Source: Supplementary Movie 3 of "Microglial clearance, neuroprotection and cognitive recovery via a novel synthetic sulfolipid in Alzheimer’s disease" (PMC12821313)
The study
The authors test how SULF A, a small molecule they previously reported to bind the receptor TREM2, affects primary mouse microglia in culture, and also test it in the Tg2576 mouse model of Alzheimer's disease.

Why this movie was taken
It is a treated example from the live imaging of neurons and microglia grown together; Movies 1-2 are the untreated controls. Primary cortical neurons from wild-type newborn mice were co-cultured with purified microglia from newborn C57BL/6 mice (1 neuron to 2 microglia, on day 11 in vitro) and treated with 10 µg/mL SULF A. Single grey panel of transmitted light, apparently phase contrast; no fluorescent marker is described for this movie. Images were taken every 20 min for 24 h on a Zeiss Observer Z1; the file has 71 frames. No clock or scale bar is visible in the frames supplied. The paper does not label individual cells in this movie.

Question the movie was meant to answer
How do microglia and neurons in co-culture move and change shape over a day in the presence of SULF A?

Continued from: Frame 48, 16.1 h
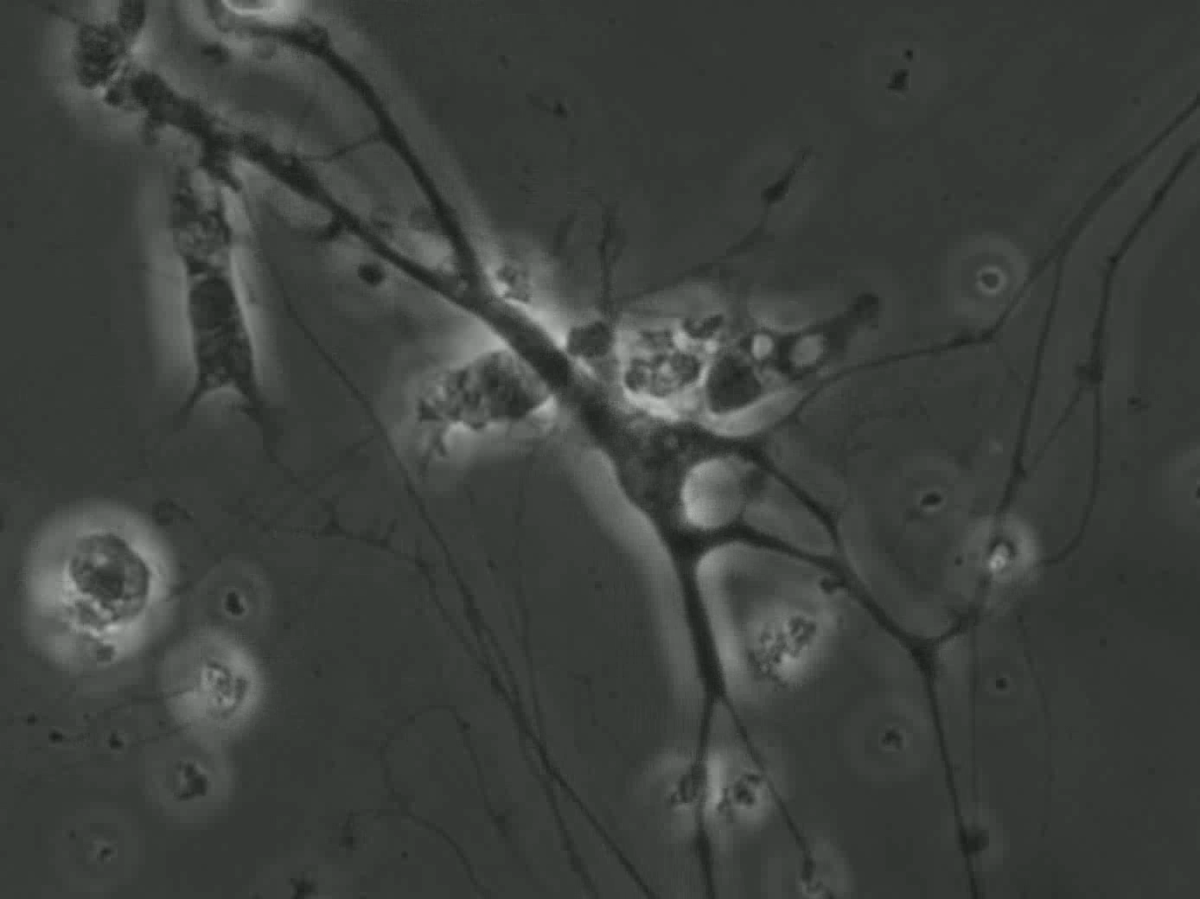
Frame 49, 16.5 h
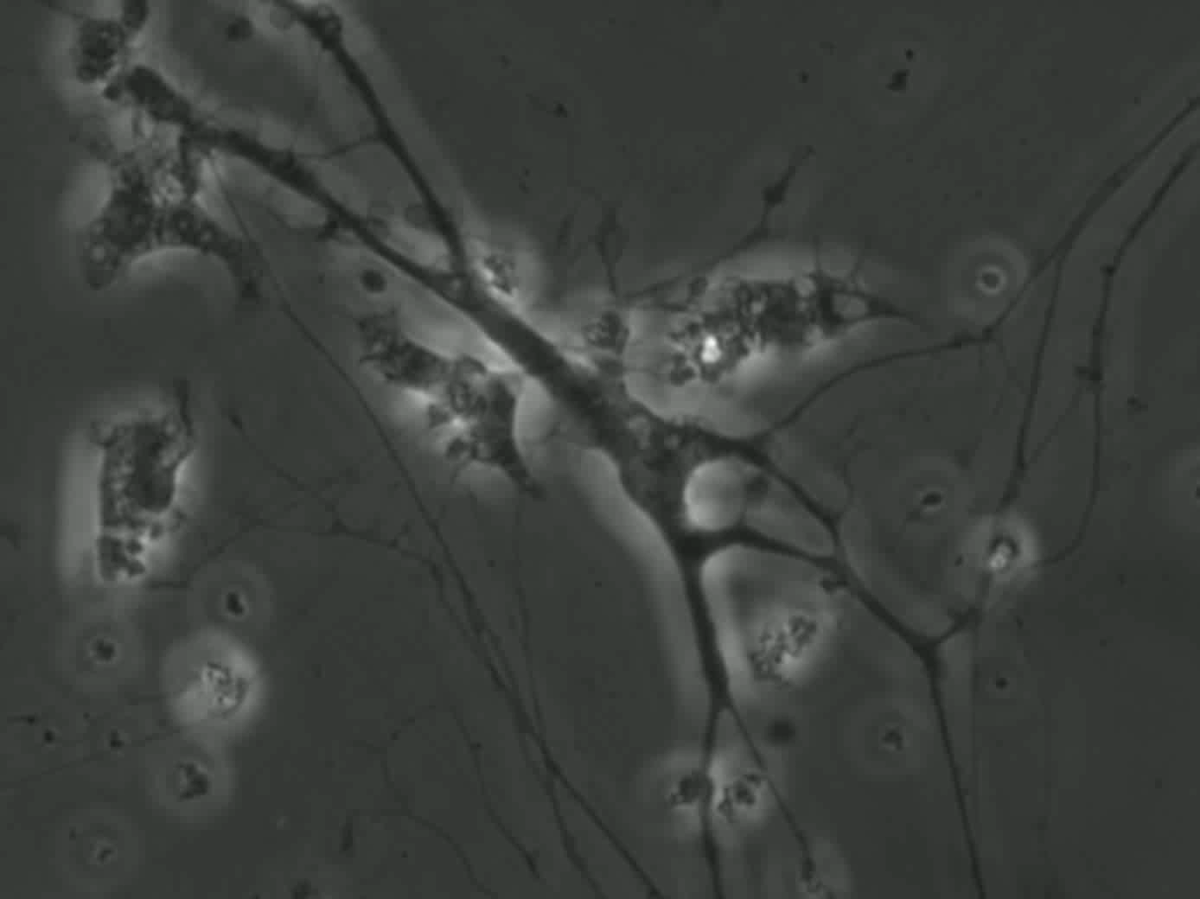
The microglia are releasing contacts and respreading within a single 20-min step, and the neuron stays continuous. The cell on the thick shaft has detached from most of it and stretched into a ragged, granular shape alongside, exposing a smooth edge, so its close apposition again ended without visible damage.

The fork-tipped cell shortened back toward the left-hand neurite, and its slim prongs became two broad, vacuole-filled lobes. This suggests rear or failed-front contraction with cytoplasm flowing into the widened arms. Where one prong had reached, a fine strand with a dark tip remains, either a retraction fibre or an uncovered neurite.

The rounded outer cell respread, sending out a thin process, which supports reversible rounding rather than death. A particle now lies where its edge had been, probably uncovered or left behind.

The two abutting outer masses now share one granular outline with fine spikes, probably filopodia, and a tapered tip near the neurite. This favours a single cell, though overlap could hide a second.

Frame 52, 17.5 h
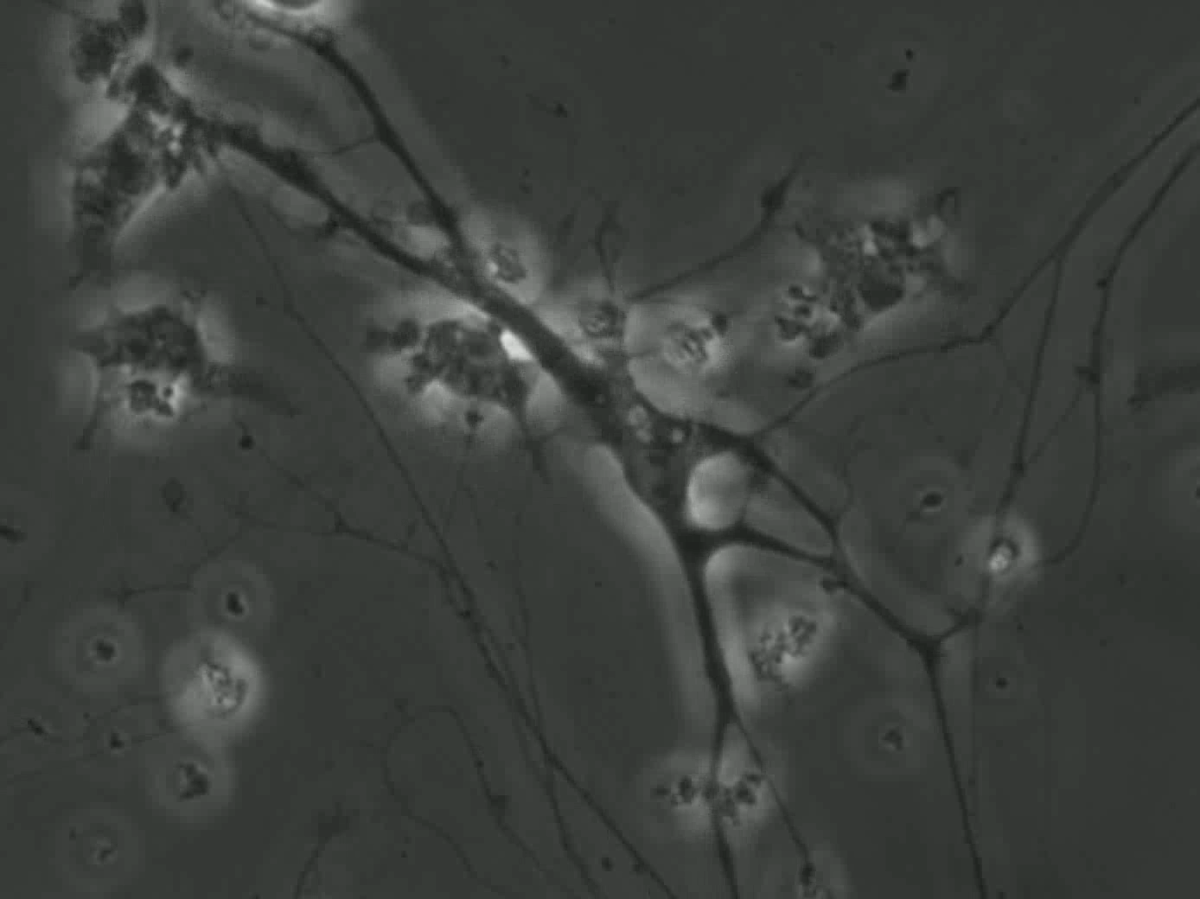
The outer microglia has crawled away from the neuron and left granular material behind. It stretched toward the far neurites by 16.8 h, then its main body turned outward while a compact clump stayed put by 17.1 h and a smaller fragment trailed between them. This could be shed material, debris uncovered or a second cell left behind; the last would weaken my single-cell reading. Its side process touched the knobbed neurite tip at 17.1 h and withdrew by 17.5 h, leaving the tip in place. A refractile particle ahead of it vanished by 16.8 h, but loose particles far from its path also disappeared, so drift is as likely as capture.

The fork-tipped microglia pulled in both lobes by 16.8 h, then sent out one broad process by 17.1 h, suggesting rapid actin remodelling from a retained attachment. Farther out, its neighbour tapered toward the long fine neurite, contracted, then extended again. The cell beside the thick shaft compacted.

The neuron stays continuous, and its lower process shifted sideways again, but its body is altered: several small, clear vacuoles now stand out beside the nucleus, whose own outline has become hard to see. This could mean endocytosis or mild stress; vesicles lying on its surface would look similar.

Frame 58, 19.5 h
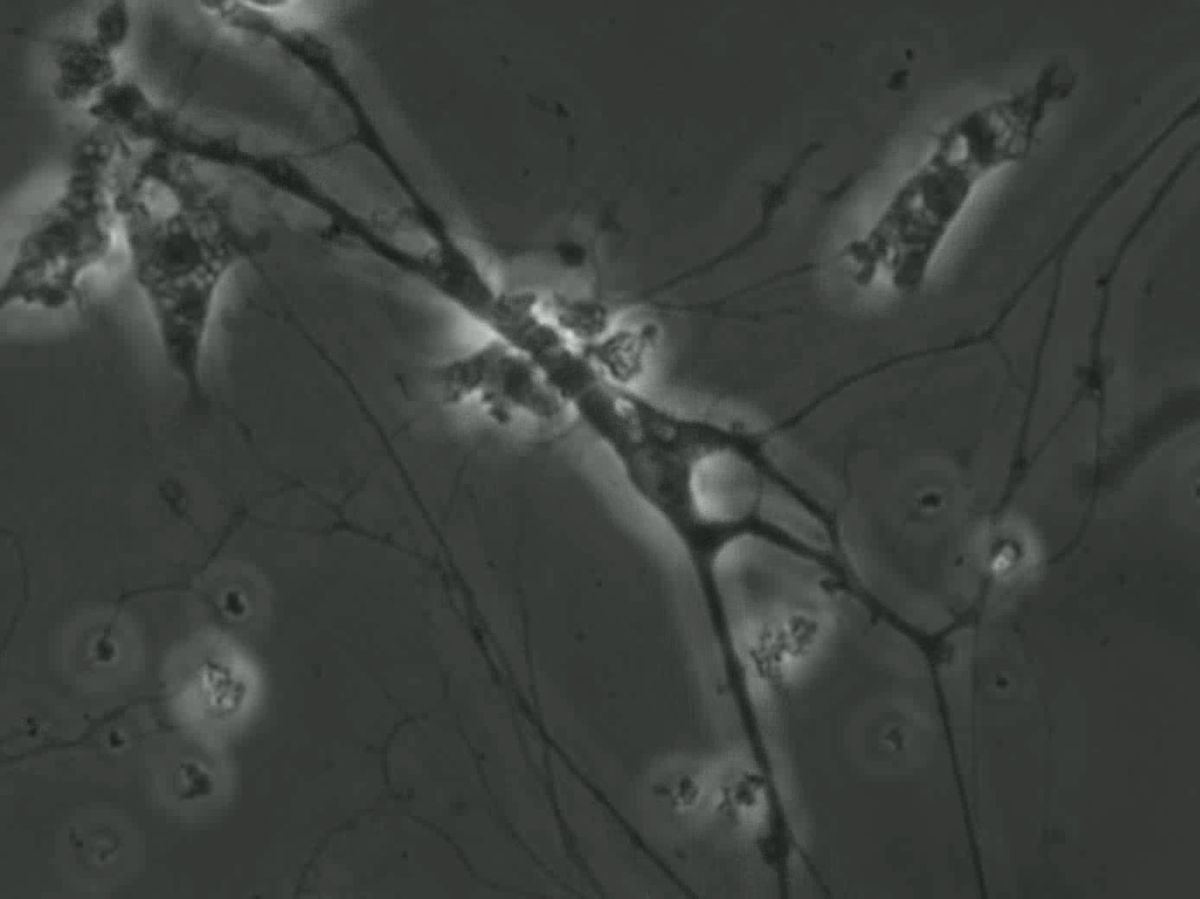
The microglia are regrouping along the neuron, and some material left outside is being drawn back in. The cell beside the thick shaft compacted against it, and by 19.5 h granular material straddles the shaft. From 18.5 h the clump left on the far side moved toward this site, probably pulled in by a microglial process, though I cannot tell uptake from gathering. A dark body parted from this cell at 18.2 h and drifted off; it had gone from that spot when the cell extended that way at 19.2 h, so recapture is possible.

The outer microglia pulled in its trailing fragment by 18.2 h, so that piece was probably its own rear, then became elongated.

Under the left-hand neurite, the outer neighbour reached up at 17.8 h, withdrew toward the field's edge, then returned beside the fork-tipped cell. Its process covered the dark-tipped strand, and the tip did not reappear, so capture is plausible.

The neuron's lower process slid off its debris clump, mostly after 18.9 h, and its branch point moved outward, suggesting neurite zippering under tension.

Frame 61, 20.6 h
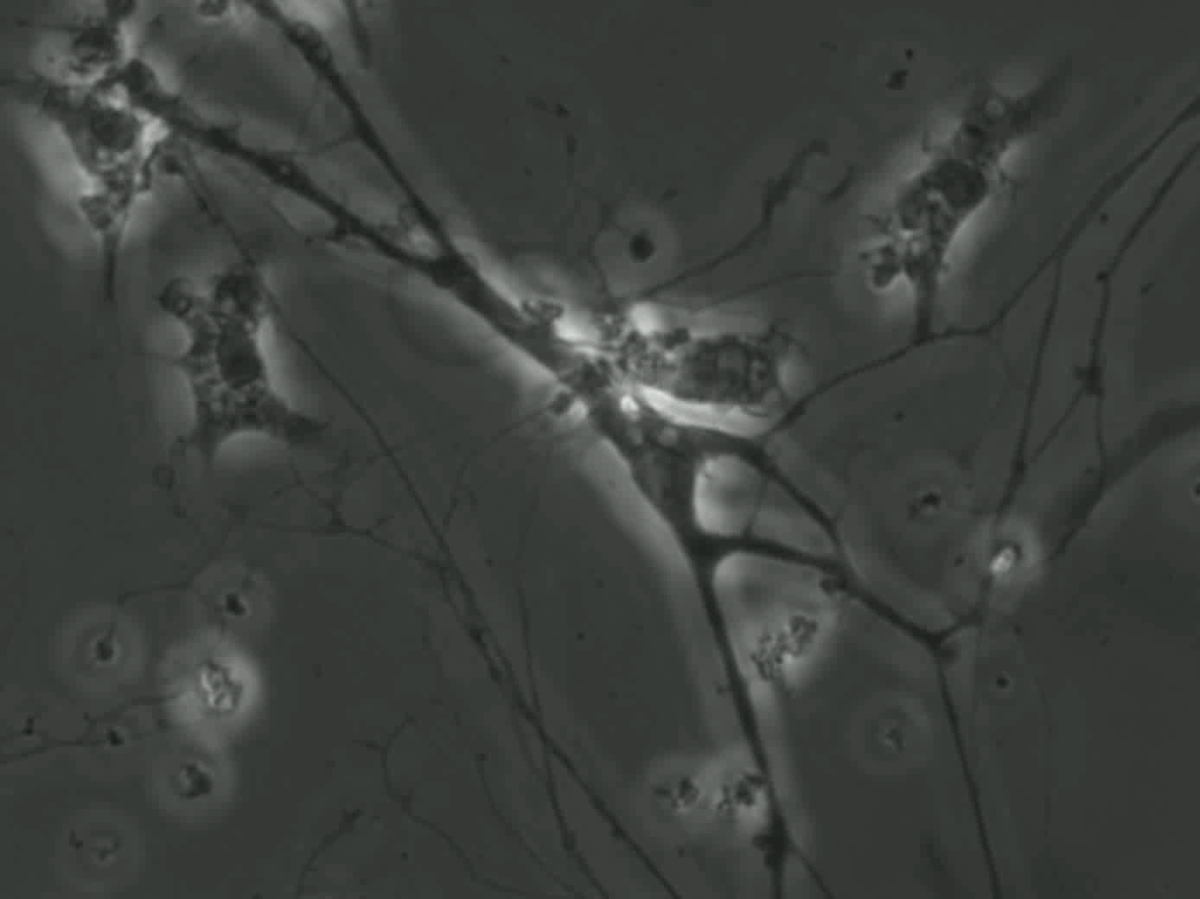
The microglia at the thick shaft has carried its bulk across the neuron. It first sent a pointed process away on the near side at 19.9 h, then reversed: that side shrank by 20.2 h, and by 20.6 h a vacuole-filled body with dark inclusions stretches toward the upper branch, leaving thin strands behind, either retraction fibres or fine neurites. Abandonment of the failed front and actomyosin-driven passage over the shaft would fit. The far-side clump is now continuous with this body, so it may have been part of the same cell rather than gathered debris. A dark body beside it shifted but stayed outside. Granular material hides the shaft at the crossing.

The fork-tipped microglia lengthened away from the crowd, then released its rear between 20.2 and 20.6 h, shortening and splaying its front. Its departure exposes a continuous fine neurite. Its neighbour drew back to the left-hand neurite, trailing a slender process.

The outer microglia retracted one brief protrusion, then touched the far neurite with a thin process, probably probing it.

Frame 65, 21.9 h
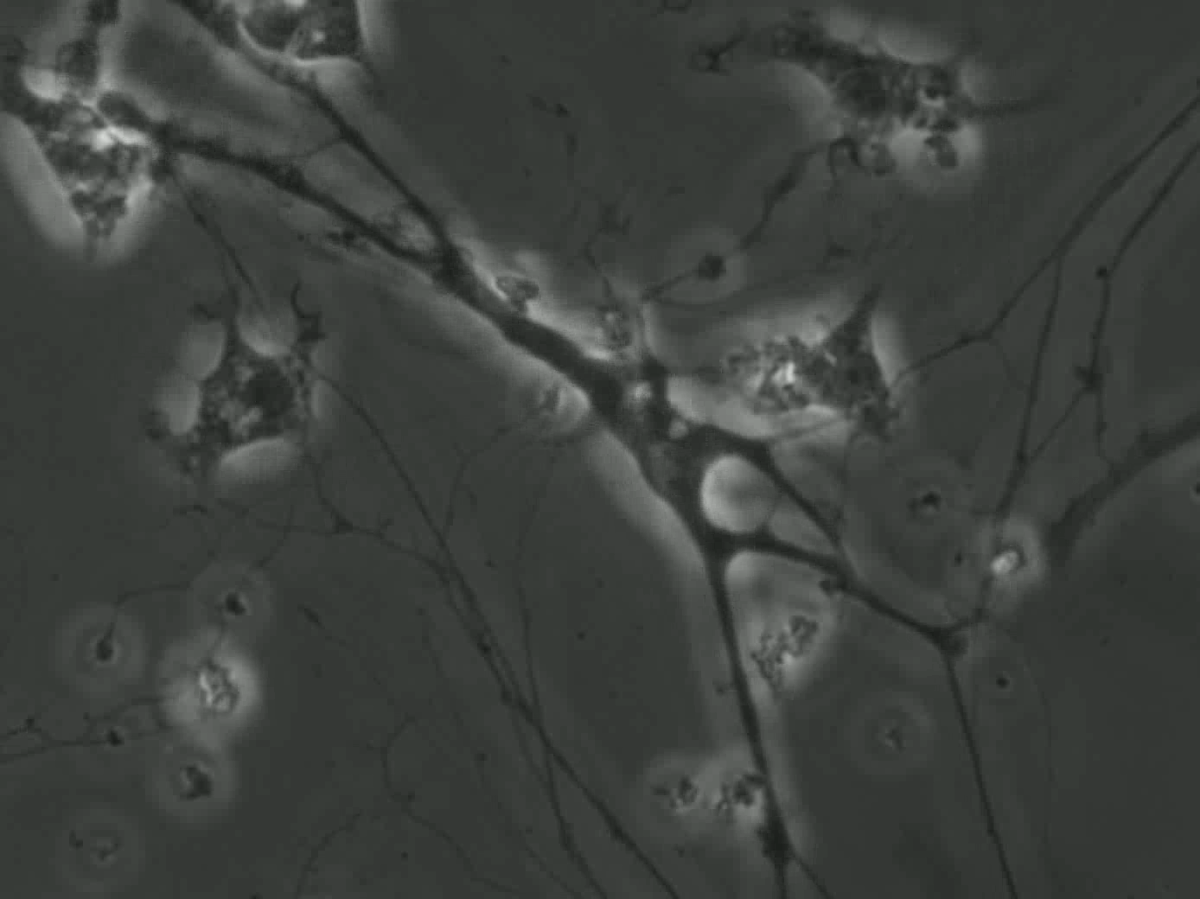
The microglia that crossed the neuron has now let go of the thick shaft, exposing it smooth and continuous, so even this prolonged straddling did no visible damage. Its front tapered and stretched toward the outer microglia, their tips nearly meeting at 21.3 h. Its rear released mostly after 21.6 h, and by 21.9 h the body had shortened behind a broad, angular front, as expected of anchored protrusion followed by rear contraction. Small granular clumps remain at the shaft, either shed material or debris it had covered. The front now bends the far neurite, consistent with traction, but hides its continuity there.

The outer microglia released that neurite by 20.9 h, letting it relax, then turned and reached the looped neurite tip. Dark debris in its path is no longer distinct; capture is plausible. The loose dark body now sits on a fine neurite, perhaps dragged as the crossing cell withdrew.

The fork-tipped microglia reached up toward the left-hand neurite, then compacted, while another vacuolated cell entered and pressed against the upright process.

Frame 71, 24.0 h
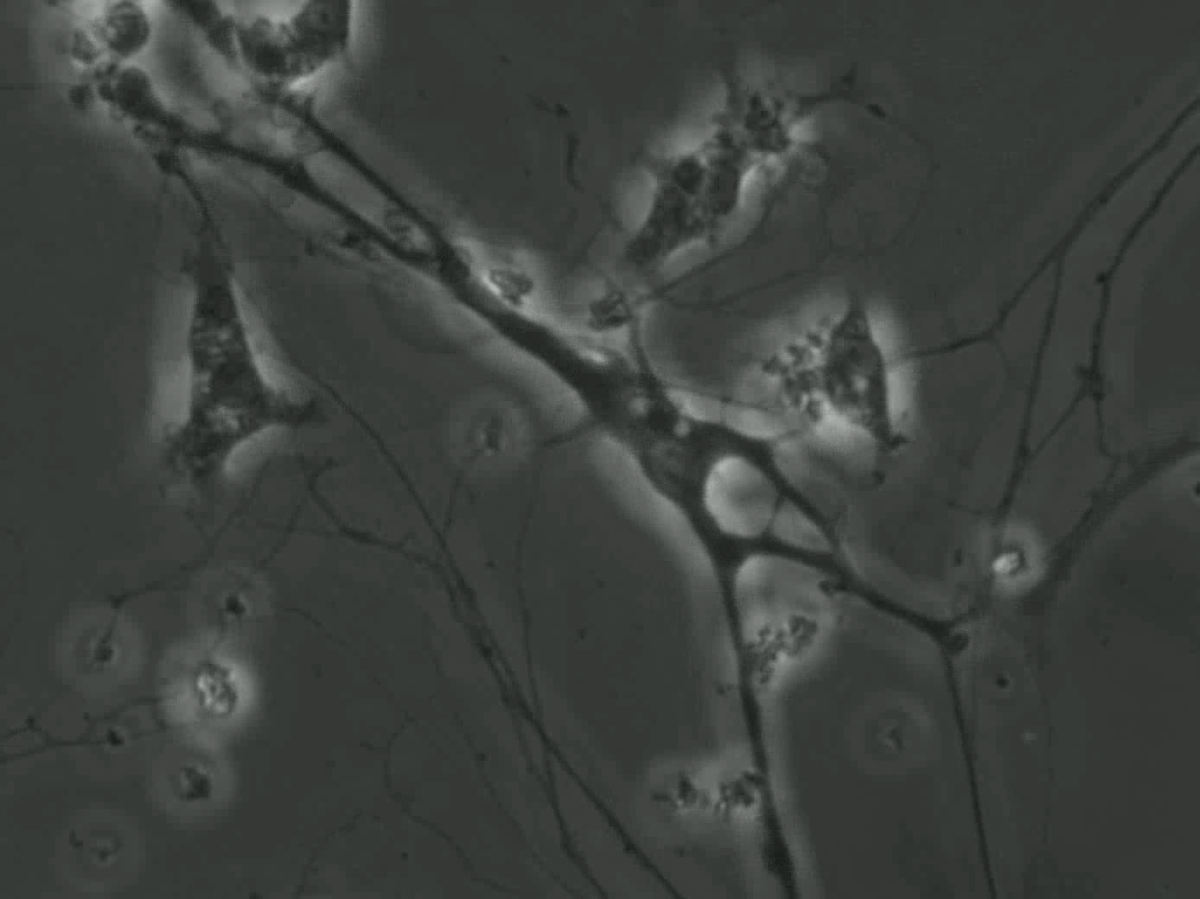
The microglia end the day still crawling and probing, and the central neuron is still continuous, with its nucleus outlined again by 23.0-23.7 h but clear vacuoles still in its body. The outer microglia reversed from the field's edge, stretched inward from 22.6 h, and touched the granular clump beside the shaft by 23.7 h. It then let go, leaving the clump slightly displaced, which suggests brief adhesion and pulling. The looped neurite tip stays visible, so this cell did not remove it.

The microglia that crossed the shaft extended toward a dark particle at 22.3 h, withdrew, then reached out again at 23.7 h. A particle reappeared there at 23.3 h, so its disappearance does not prove uptake. This cell never left the far neurite: a thin strand still runs from the neuron to one side of it and the distal part meets its other side, displaced, so traction is likely but an unbroken neurite cannot be shown. The loose dark body vanished by 22.3 h with no microglia over it; it was probably floating, not attached to the neurite as I suggested. Another clump drifted off the shaft untouched.

The fork-tipped cell lengthened, compacted and lengthened again. The vacuolated cell left the left-hand neurite's outer side, but that neurite's far end is obscured. One treated field cannot credit any of this to SULF A.

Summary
Microglia patrol by protruding, adhering and contracting, probably through actomyosin, while the neuron they crawl over yields elastically. By 1.7 h a ruffled microglia straddled the thick neuronal processes and drew them together. They stayed partly joined, but when microglia uncovered the left-hand shaft at 3.1 h it was continuous and sprang partly back. Between 4.1 and 5.5 h a vacuolated microglia squeezed across the fork, passing dark bodies and vacuoles through a narrow neck, and probably abandoned its long tail, which collapsed onto a neighbouring granular cell by 9.9 h. A newcomer rounded by 9.9 h and resolved into two cells by 11.0 h, probably by division. Microglia then repeatedly polarised, rounded and respread; one carried its bulk across the shaft around 20.6 h and had released it by 21.9 h, leaving it smooth. Debris handling was mixed: an attached refractile body vanished as microglia advanced on it at 3.1 h, and debris on fine neurites was gone at 13.4 h, but other debris reappeared after being covered and a carried clump was dropped at 13.0 h. Internalisation was never confirmed. The central neuron persisted to 24.0 h, but its processes were bundled and vacuoles stood out in its body from about 16.5 h.

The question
The movie answers this partly. It shows clearly how microglia behave with SULF A present: they stay motile all day, switch between elongated, spread, lobed and rounded shapes, often within one or two 20-min steps, and contact neurites repeatedly (4.1, 11.0, 16.5 and 24.0 h). The neuron's nucleus strays only about one nuclear diameter from its start while the body stretches and the processes bend, shift and join. It does not show whether SULF A causes any of this, and it has no TREM2 readout. The companion movies urge caution: vacuole-filled cells also occur without treatment, and the share of each field that changes per step is about 8% here but 3% in the second treated movie, against 4% and 3% in the two untreated ones. That is a crude measure, affected by cell density and stage movement, but this field looks unusually busy rather than typical of treatment. Cells also enter, leave and overlap, so individual identities and speeds are uncertain.

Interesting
First, the neuron's two lower processes, separate at 0.0 h, share a base by about 8 h, are joined over some two nuclear diameters more by 13.7 h and run as nearly one shaft at 24.0 h. This suggests zippering, where adhesion between shafts outweighs tension [PMC5478281]. I am fairly sure of the joining, but not of the mechanism. Neuronal processes draw together in a similar way in both untreated movies, and no microglia touches the advancing junction up to 13.7 h, so neither SULF A nor direct microglial pulling there seems to be required. Blocking neural adhesion molecules, or imaging neurons alone, would test it.

Second, the newcomer's rounding and cleavage-like separation (9.3–11.0 h) suggest microglia proliferate here; in other work a TREM2-activating antibody increased proliferation of macrophages in culture [PMC7796541]. Division is likely but unproven, and a SULF A effect is speculative. A DNA reporter and EdU counts, with and without SULF A and in TREM2-null microglia, would test both.

Third, a granular clump beside the lower processes persists from 0.0 to 24.0 h, although an attached refractile body elsewhere disappeared within 20 min as microglia reached it. They may be selecting targets by eat-me signals, or simply not reaching the clump. Persistence is fairly certain, selectivity only a guess. Labelled annexin V and pH-sensitive debris would separate these and confirm real uptake.

